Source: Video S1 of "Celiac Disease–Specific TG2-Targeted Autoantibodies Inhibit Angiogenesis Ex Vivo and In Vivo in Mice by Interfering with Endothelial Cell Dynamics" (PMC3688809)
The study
Celiac patients carry autoantibodies against the enzyme transglutaminase 2 (TG2). The authors test what these antibodies do in mouse aorta rings, in matrigel plugs in mice, and in cultured human endothelial cells.

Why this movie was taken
To follow live human umbilical vein endothelial cells (HUVECs) embedded in matrigel, in a Cell-IQ imaging incubator. The images are greyscale; no fluorescent marker is mentioned for this culture. Five labelled panels: Basal (left, no antibody added); non-CD IgA (top middle) and CD IgA (top right), total serum IgA from non-celiac controls or celiac patients; non-CD Mab (bottom middle), control monoclonal antibodies against E. coli proteins; CD Mab (bottom right), a patient-derived monoclonal antibody against TG2. Antibodies were used at 1 µg/ml. Each panel appears to be a mosaic of adjoining fields. Images were taken every 5 min; the caption says culture lasted ten days, while the paper's analysis covers 48 h, so the span shown is unsure. Scale not given.

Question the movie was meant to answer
How do the endothelial cells move and organise over time in each condition, and do the conditions differ?

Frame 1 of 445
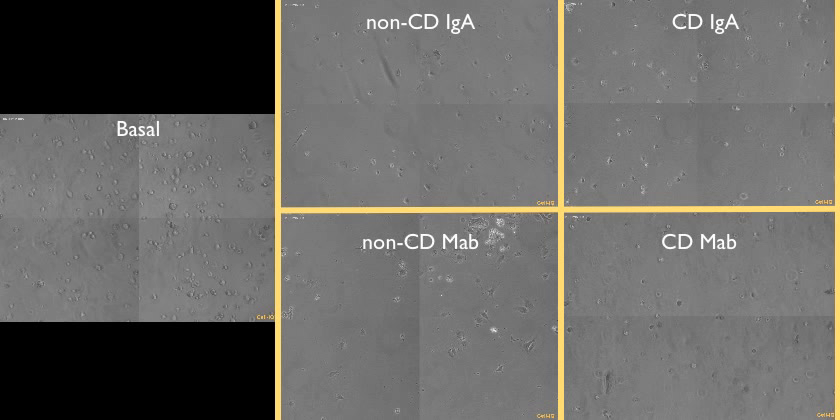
Human umbilical vein endothelial cells, the lining cells of a vein, are suspended here in matrigel, a laminin- and collagen IV-rich basement-membrane gel. In such gels, endothelial cells normally grip the matrix through integrins, extend protrusions, pull on the gel and crawl toward one another, then join into cords that resemble early capillaries. TG2 could enter at several steps: it crosslinks matrix proteins, and at the cell surface it helps integrins bind fibronectin. Celiac antibodies that bind TG2 might therefore alter adhesion, protrusion or migration. Control IgA and anti-E. coli antibodies test whether any effect needs celiac specificity.

At the start, the cells are mostly single and no panel contains a cord network. Most basal cells are compact and rounded, as expected before they have gained traction. Some cells given the control monoclonal already have angular bodies and short processes, so they have begun to engage the matrix; the bright, granular clumps near them are probably aggregated or dying cells. The basal culture looks more crowded than the others. Because cells must reach neighbours to form cords, that uneven start could influence later networks independently of antibody. One frame cannot yet show an antibody effect.

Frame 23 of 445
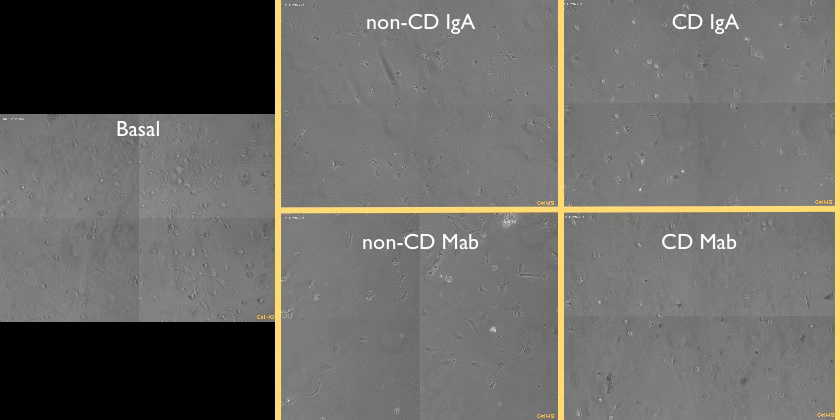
The endothelial cells are moving from attachment to polarised crawling, most clearly with the control monoclonal. There, angular cells have stretched into spindles with long, thin processes, and they change shape and position while remaining mostly separate. Such elongation normally requires actin-driven protrusion at the front, new integrin grips and myosin contraction to bring up the rear. The processes probably probe the gel for traction and neighbours. The granular clump has shrunk to a compact mass, perhaps because its cells contracted together or some crawled away, so it may not be simply dying material.

Cells with non-CD IgA are also becoming angular and branched, and some basal cells have flattened or lengthened. With CD IgA a few cells extend processes but many stay rounded; with CD Mab most remain compact. This lag fits weakened matrix engagement through TG2, but the control monoclonal cells had a head start, and differences in cell health or depth in the gel could also contribute. No panel has a connected network yet.

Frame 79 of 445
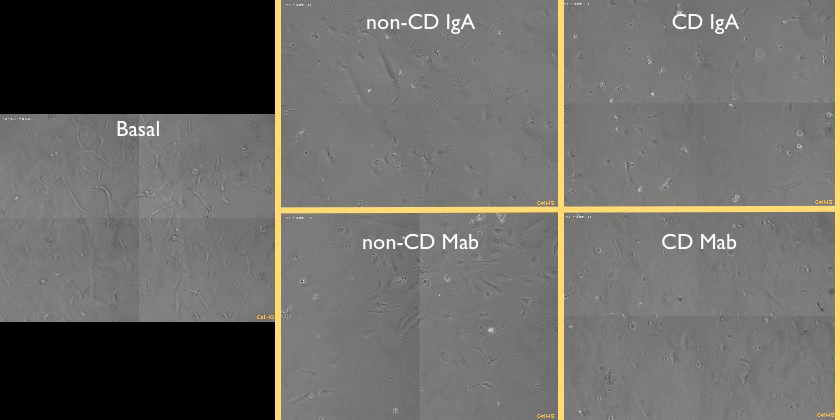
The basal endothelial cells have now switched from rounded to polarised, and they are joining up. Rounded cells give way to flattened, lengthening ones within the first third of the interval; in the second half, thin curved spindles meet end to end, fork and enclose several open loops. The delay probably reflects the time needed to build adhesions and traction. In such gels, tension along the matrix can guide neighbours toward each other, but these thin contacts are still changing and are not yet a stable network.

With the control monoclonal, spindles keep changing position and gather into loosely parallel groups; their higher local number suggests cells moving into view, though division is possible. Some non-CD IgA cells lengthen and approach neighbours. Most CD IgA cells remain compact and isolated, as do most CD Mab cells, although a few lengthen.

Basal cells began rounded too, so the control monoclonal's head start no longer explains the whole difference. Impaired TG2-dependent adhesion or migration fits better, but basal crowding still favours contacts.

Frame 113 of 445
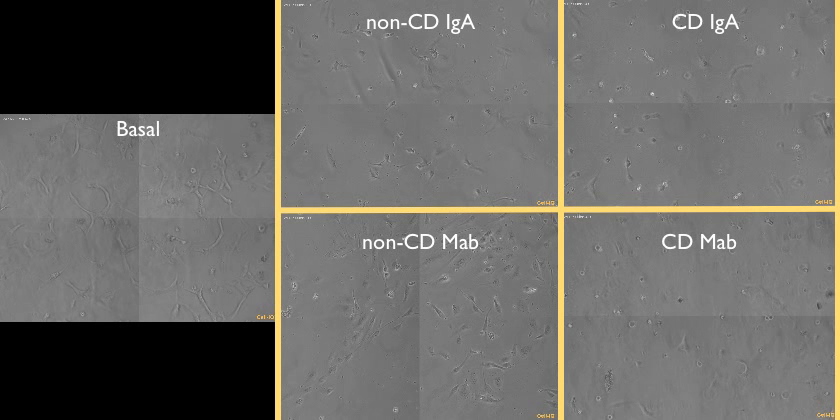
With the control monoclonal, the endothelial cells are spreading as a loose, motile population rather than locking into cords. They advance from the crowded side into previously sparse gel, and the earlier parallel groups prove temporary: they break up, and by the end a new diagonal file of spindles has formed beside scattered single cells. Contacts are probably made and released faster than VE-cadherin junctions can stabilise them. The rising cell number fits immigration, perhaps with division. Bright, rounded cells and clumps shift among the spindles; they could be dividing, detached or dying.

Basal cells move less but hold their contacts better, with curved spindles joined into longer and occasionally branched chains. Non-CD IgA cells gather in small, branched clusters.

A few CD IgA cells have lengthened, so spreading is not abolished, but most remain compact and separate. CD Mab cells change least. This still fits weakened traction or migration, although sparse neighbours and differing starting densities remain alternatives.

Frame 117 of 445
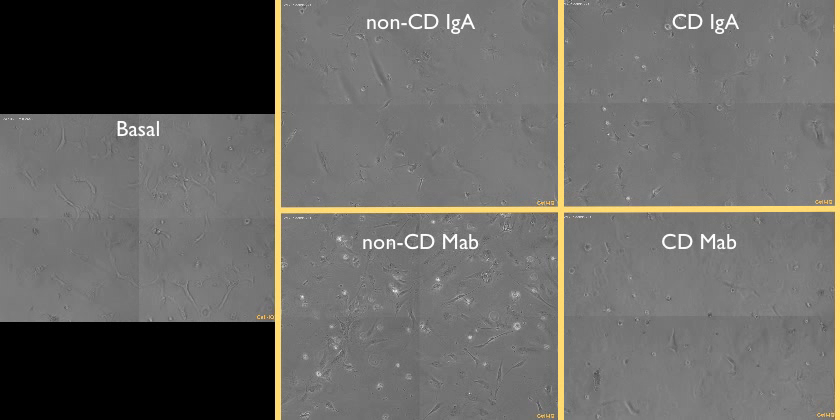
The cultures probably did not reorganise this much in one step; what they are seen through has changed. The pictures come about 3 hours apart, judging from the daily rhythm of the on-screen clock, and the clock shows no longer pause here. Yet the non-CD IgA, CD IgA and CD Mab cells all shift together by roughly a cell length, and illumination or focus changes too. A displaced dish or stage fits best, perhaps during a medium change.

With the control monoclonal, no arrangement can be matched across the step: the diagonal file is gone and spindles lie in many directions among many more bright, round cells. A different field or focal plane could account for this; if the cells themselves changed, they are more likely detached or dying than all mitotic at once.

Basal cells stay in register. Their open ring, curved strands and fork are still recognisable, so those contacts have lasted. Non-CD IgA cells keep their branched groups once the shift is allowed for.

Most CD IgA and CD Mab cells remain small and separate, so the difference in spreading survives the change, although its cause is still unproven.

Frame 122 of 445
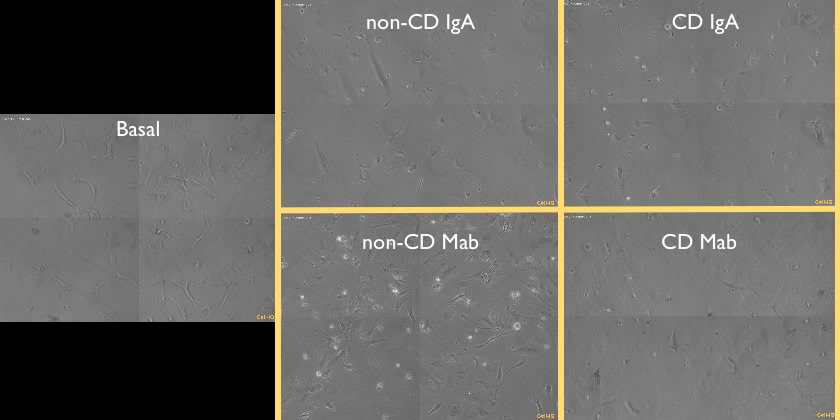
The endothelial cells hold exactly the same positions, outlines and contacts in all five conditions. Living endothelial cells usually ruffle their edges within minutes, and even the most motile control monoclonal spindles show no advance, so this is one recorded picture held on screen rather than a pause in migration. The movie changes in steps, each picture lasting about five frames and standing roughly 3 hours after the one before.

The stillness therefore says nothing about whether migration has stopped, cannot separate the antibody conditions, and does not show whether any contact has matured into a stable junction. Nor does it tell whether the bright, rounded control monoclonal cells are dividing, dying or weakly attached, because no time passes in which a division could be seen.

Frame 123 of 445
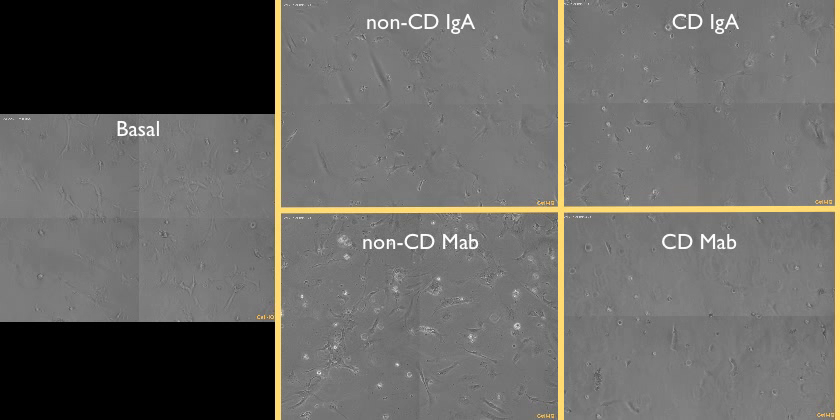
With the control monoclonal, the endothelial cells move on while a second population stays put. This is the next recorded picture, about 3 hours later by the clock's rhythm, long enough for spindles to relocate and re-form contacts. Many bright, rounded cells among them remain exactly where they were, so the field itself has not shifted. Mitotic cells usually divide and flatten within an hour or two, so the persistent round cells are more likely dying, dead or weakly attached, without useful traction. Around one group of them, spindles have gathered into a denser, branched cluster.

Basal cells keep both arms of their open ring in place and a small fork, but a long chain and a curved strand fade or are lost, so some contacts last while others are temporary. Softer focus may hide part of them. Non-CD IgA cells change less, and their longest spindles stay put. CD IgA cells show some local rearrangement, while most CD Mab cells remain small and in place, consistent with reduced motility but not proof that the antibody acts through TG2.

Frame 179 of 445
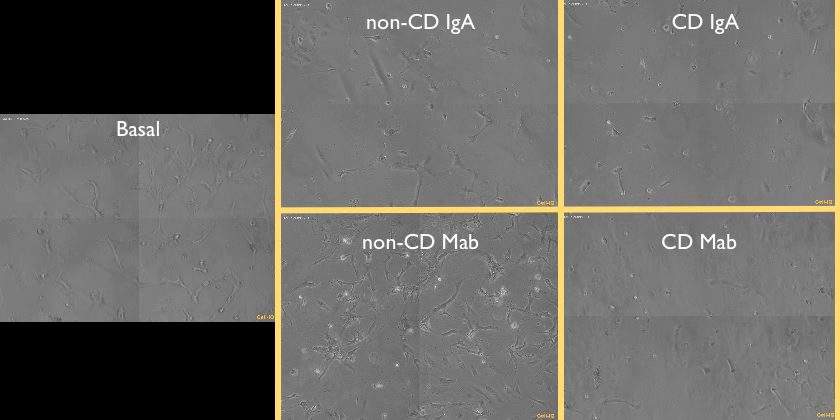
The control cultures are moving from brief contacts to multicellular cords. With the control monoclonal, spindles gather around granular clusters and join end to end. The branched links are still remodelled, but a long, curved strand forms late and lasts to the end. Contacts that bear tension probably now last long enough for cadherin junctions to strengthen, while myosin contraction draws neighbours in. Fewer bright, rounded cells remain scattered and some clumps shift, so not all are inert as I suggested; some may re-spread or be pulled along by neighbours.

Non-CD IgA cells build a branched chain around a long process that lapses once, then returns and persists. Basal cells keep the open ring, which closes for part of the interval, and rebuild a forked strand beside it.

A few CD IgA and CD Mab cells lengthen, but most stay small and separate, without comparable cords. Elongation without assembly fits impaired migration toward neighbours, perhaps through TG2, but sparse cells could also limit encounters.

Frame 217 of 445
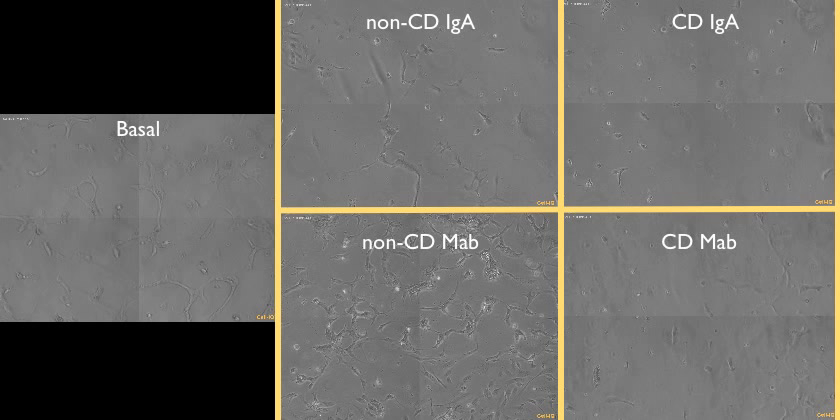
The control endothelial cells are consolidating contacts into longer cords, though individual links still break. With non-CD IgA, the branched chain reorganises early around its long process into a thicker, bent cord that then persists, as expected if cells recruited along one tensioned path strengthen their junctions there. Basal cells extend curved, forked strands into loop-like arrangements.

With the control monoclonal, the curved strand from the last note first rejoins a granular node and lengthens, then pulls back midway into a shorter branched piece, so its stability was temporary. Spindles then line up in a parallel bundle, which also disperses, while short branched links between granular clusters spread and begin to outline cell-poor spaces. Cells probably pull on shared matrix and reel neighbours in, replacing weak links.

CD Mab cells now form a long, thin curved strand that lasts, so anti-TG2 antibody does not abolish elongation or perhaps assembly. Most of their neighbours remain small and separate. CD IgA cells do too, and they are becoming fewer, down by more than a quarter since day 3. This fits slowed or less frequent cord formation, with sparse neighbours and, for CD IgA, cell loss as alternatives.

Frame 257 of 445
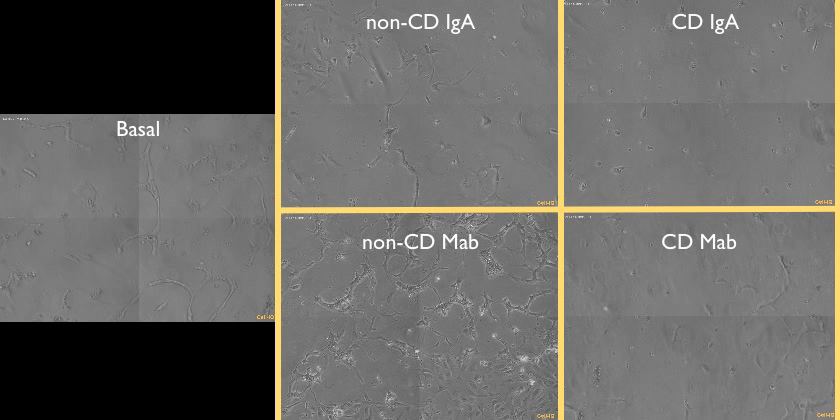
With the control monoclonal, the endothelial cells are progressing from short, shifting links to a coarse mesh. Neighbouring clusters fuse into thicker, branched cords that arc around widening cell-poor spaces, mostly in the second half of the interval. Myosin-driven contraction probably reels cells into shared nodes, while matrix tension directs others along existing cords. Individual links still change. Beyond the mesh, spindles crowd together without clearing spaces; immigration or division could supply them.

The bent non-CD IgA cord persists, as expected for a reinforced junctional path. A crowd of spindles begins to enter from one edge of the culture, while a separate ladder of thin links forms and then partly collapses into an arc. In the basal culture, a long strand strengthens, but a small loop shrinks away, so closing a loop does not guarantee stability.

The CD Mab strand reshapes into forked pieces that come to lie end to end, yet gains no extensive network. CD IgA cells stay compact and scattered, and a few elongated ones are lost. This fits impaired recruitment into cords, although low cell density would also limit it.

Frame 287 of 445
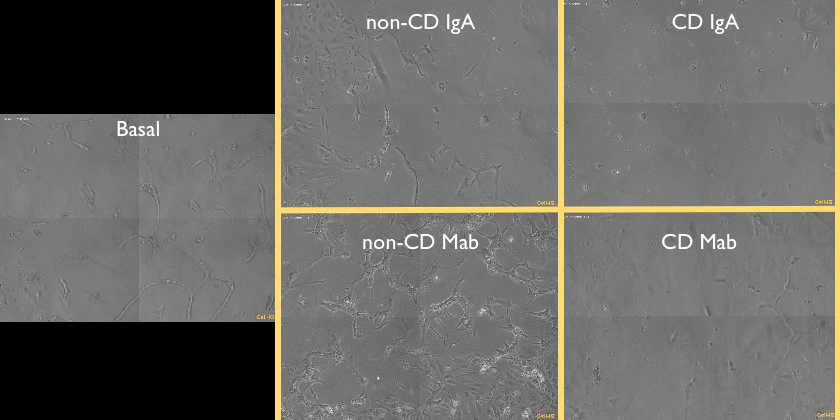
With the control monoclonal, the endothelial cells are extending the coarse mesh by redistributing cells from dense nodes into connecting cords. A compact granular cluster loosens and opens around a small gap, while neighbouring clusters send out branches that meet, part and rejoin around cell-poor spaces. Contraction probably keeps remodelling the links even as the overall mesh survives. The crowded area beside it is also becoming more cord-like.

Non-CD IgA spindles keep pouring in from the same edge, so that occupied area on that side roughly doubles while the far side stays sparse. That one-sided advance points to migration from a denser region, though division could add to it. Their bent cord thins or separates at its bend, so I overstated how reinforced it was, while the nearby arc re-branches into a forked strand. Basal strands persist and strengthen their forks.

The CD Mab fork persists and stays joined to the strand below it, showing that some anti-TG2-treated cells can assemble and branch. The antibody may therefore reduce recruitment rather than block cord formation, though this remains one local strand. CD IgA cells stay compact and scattered.

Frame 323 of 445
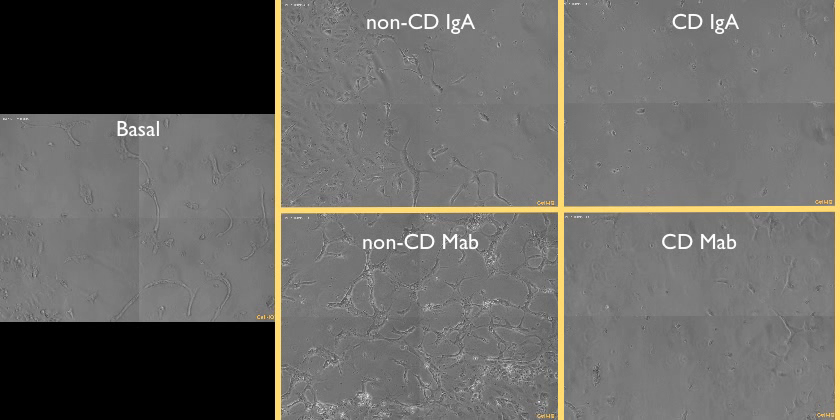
With the control monoclonal, the endothelial cells are turning the coarse mesh into a more continuous network. One node spreads into cords flanking an elongated gap, while separate clusters join end to end into a long, branched cord, mostly in the second half of the interval. The crowded area beside it now opens into smaller cell-poor spaces bounded by cords. Contraction probably clears these spaces by drawing cells onto shared paths; a good local supply of cells would help.

The non-CD IgA spindles keep advancing as a broad, crowded population. The bent cord, which I had thought was failing, thickens and late on sends a thin side branch toward the neighbouring arched strand. Basal strands persist, but part of a fork is lost.

The CD Mab strand loses a side branch and becomes less continuous, so assembly occurs there but is poorly maintained. CD IgA cells remain compact and are now only about half as numerous as at the start. Weaker adhesion through TG2 could explain this, as could poor survival or too few neighbours to reinforce contacts.

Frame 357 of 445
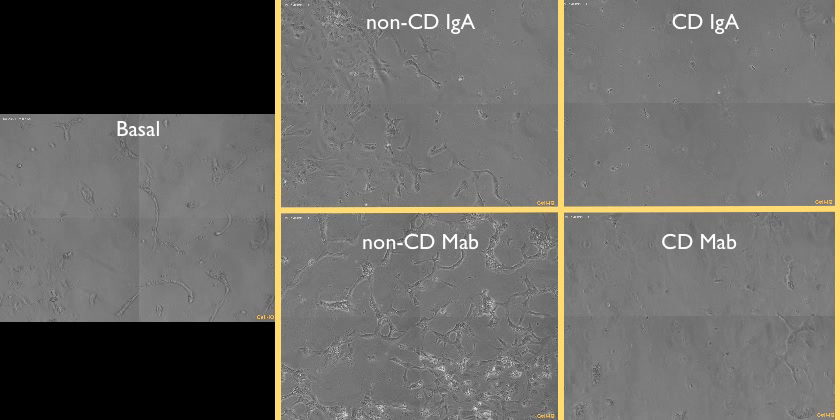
With the control monoclonal, the endothelial cells are coarsening their network rather than simply extending it. Cells withdraw from many fine links around the small spaces and gather into fewer, thicker cords and granular nodes. By the end several spaces have merged, and some clusters stand almost isolated, so the continuity I described last time was temporary. Myosin tension probably breaks weakly anchored links and draws their cells into stronger ones, although cell loss could also thin the mesh.

The non-CD IgA crowd becomes less uniform, forming streams and clumps with gaps between them. Its bent cord breaks into short pieces, and the neighbouring arch sheds one leg but keeps the rest. Basal cells keep their main curved strands but lose others.

The CD Mab strand becomes clearly forked again, so I was too quick to call its assembly poorly maintained. CD IgA cells remain compact and scattered. Control links also break, so what separates the conditions more consistently is how many cells join cords, which could reflect TG2-dependent motility or local density.

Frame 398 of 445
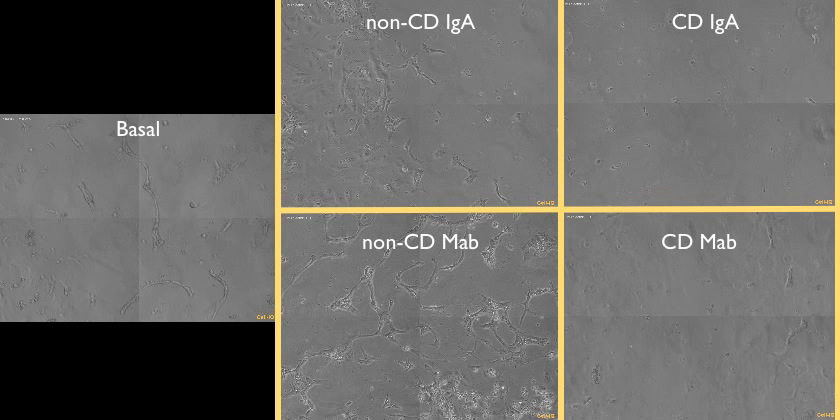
With the control monoclonal, the endothelial cells are turning over their network around a few lasting cords. The long cord beside the left-hand cluster persists and thickens, while its upper side links drop away. A granular cluster that had looked nearly isolated sends out an arm that joins a neighbouring cord, then spreads into a many-armed node. Cells held in clusters can therefore still be recruited, so isolation was not a final state. The crowded area repeatedly gathers into granular clumps with gaps between them, probably because contraction outpaces anchorage, though some cells may be dying.

The non-CD IgA crowd also becomes clumpier. Its remaining arch holds for most of the interval, then breaks late into a compact cluster and a separate spindle, as expected if tension snaps a thin link. Basal cells keep their main curved strands.

The CD Mab fork fades early, leaving a shorter strand, so its recovery was brief. CD IgA cells remain compact and scattered. Cords fail in controls too, but only the control monoclonal cells clearly rebuild them here, probably helped by their density.

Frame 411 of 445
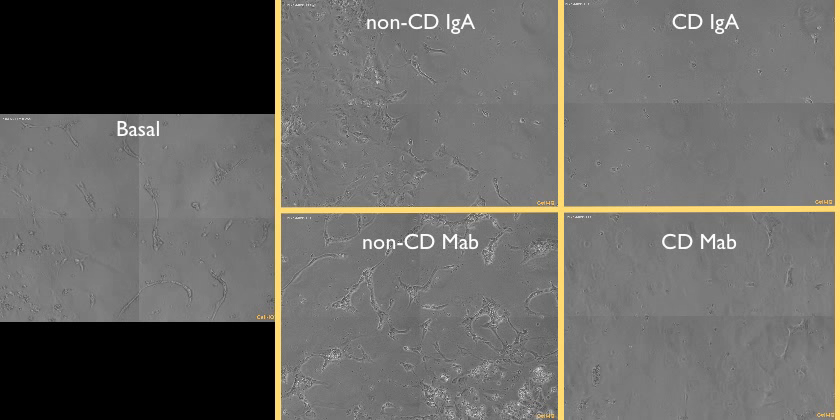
With the control monoclonal, the endothelial network is fragmenting into shorter cords and nodes. The upright cord beside the left-hand cluster survives as one arm of an inverted V, but the thin links from its base to the cluster below it break. The many-armed node opens around a gap but keeps its loop, while a nearby curved cord straightens into a branched arm. Contraction probably pulls weak links into anchored nodes. The crowded area gathers into larger, rounder, granular clumps, through cell-cell pulling exceeding matrix grip, or cell death.

These changes come over two successive pictures, about 3 hours apart, so the links fail within hours.

The non-CD IgA crowd moves and re-forms its granular clumps without losing them. Basal cells keep their arch and curved strand, but the tall upright strand parts from the cord above it, again as expected where tension exceeds a thin junction; small cells gather beside them. The CD Mab strand remains local and CD IgA cells stay compact, still consistent with poor recruitment or sparse neighbours.

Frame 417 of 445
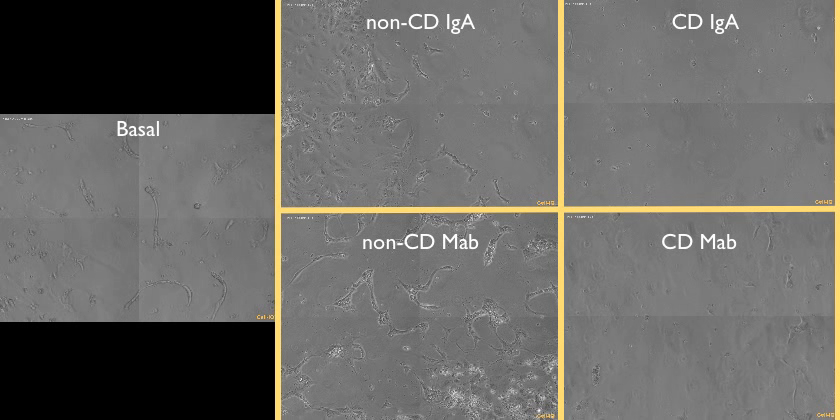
With the control monoclonal, the endothelial cells are rejoining some of the fragments left by the last break-up. The inverted-V cord gathers a node at its lower end, and a neighbouring spindle lengthens and links to it, making a zigzag strand. A separate spindle likewise attaches to the base of the nearby branched arm. Its processes probably found a neighbour, adhered and pulled. The many-armed node does the opposite: its cells compact at the top while the lower sides of its loop thin to faint threads, so the loop I said it kept is now failing. The crowded area remains granular.

The changes span two successive pictures, about 3 hours apart, so both linking and loss are happening within hours.

Non-CD IgA cells form granular clumps in parts of the crowd, while a short cord beyond it lengthens. Basal strands persist. CD Mab cells shift only thin processes below their local strand and CD IgA cells hardly change, which fits low motility or too few neighbours.

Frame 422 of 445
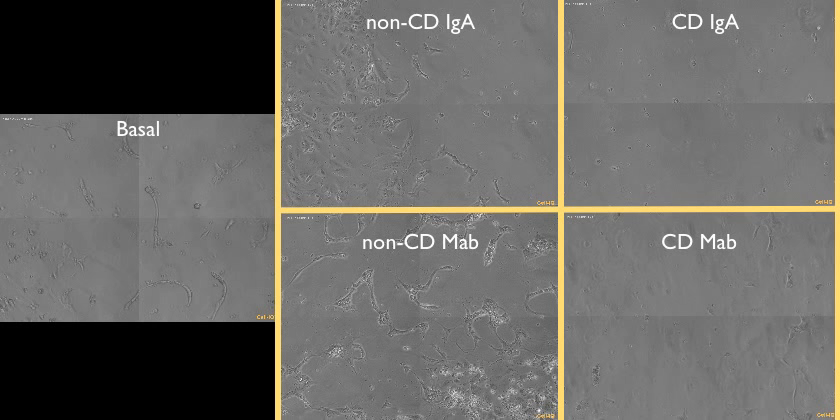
The endothelial cells keep their shapes, positions and contacts in all five conditions because the movie is still holding the previous picture. With the control monoclonal, the zigzag strand and the branched arm stay joined, the many-armed node keeps its thinned lower threads, and the crowded area stays granular. The non-CD IgA cords and the basal strands are also unchanged, and the CD IgA and CD Mab cells stay where they were.

Even the most motile cells show no advance or edge ruffling, so this stillness cannot be credited to mature junctions or to antibody. It gives no new information about motility, and the state of the cultures is the one described last.

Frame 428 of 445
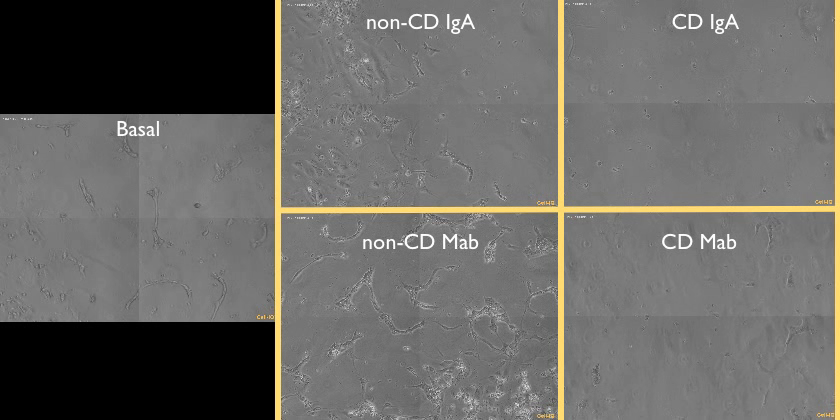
With the control monoclonal, the endothelial cells are rebuilding a loop that looked close to collapse. The faint threads below the many-armed node first give way to one distinct curved cord. Cells then leave the node along a second arm, and the two sides meet at a small new cluster, re-enclosing the space. I was too quick to call that loop failing: probably some thin threads kept enough tension or adhesion for cells to follow and reinforce. A nearby granular clump stretches into a diagonal cord, so its cells are alive and motile, while the crowded area splits into smaller clumps with wider gaps. The zigzag strand and branched arm persist.

These changes take two successive pictures, about 3 hours apart, so a loop can be re-enclosed within roughly 6 hours.

The non-CD IgA crowd clumps further, but its short cord lasts. Basal strands persist. The CD Mab strand stays local, with only a thin forked thread changing beneath it, and CD IgA cells stay compact. Rebuilding needs mobile neighbours, so reduced motility or sparse cells could explain its absence there.

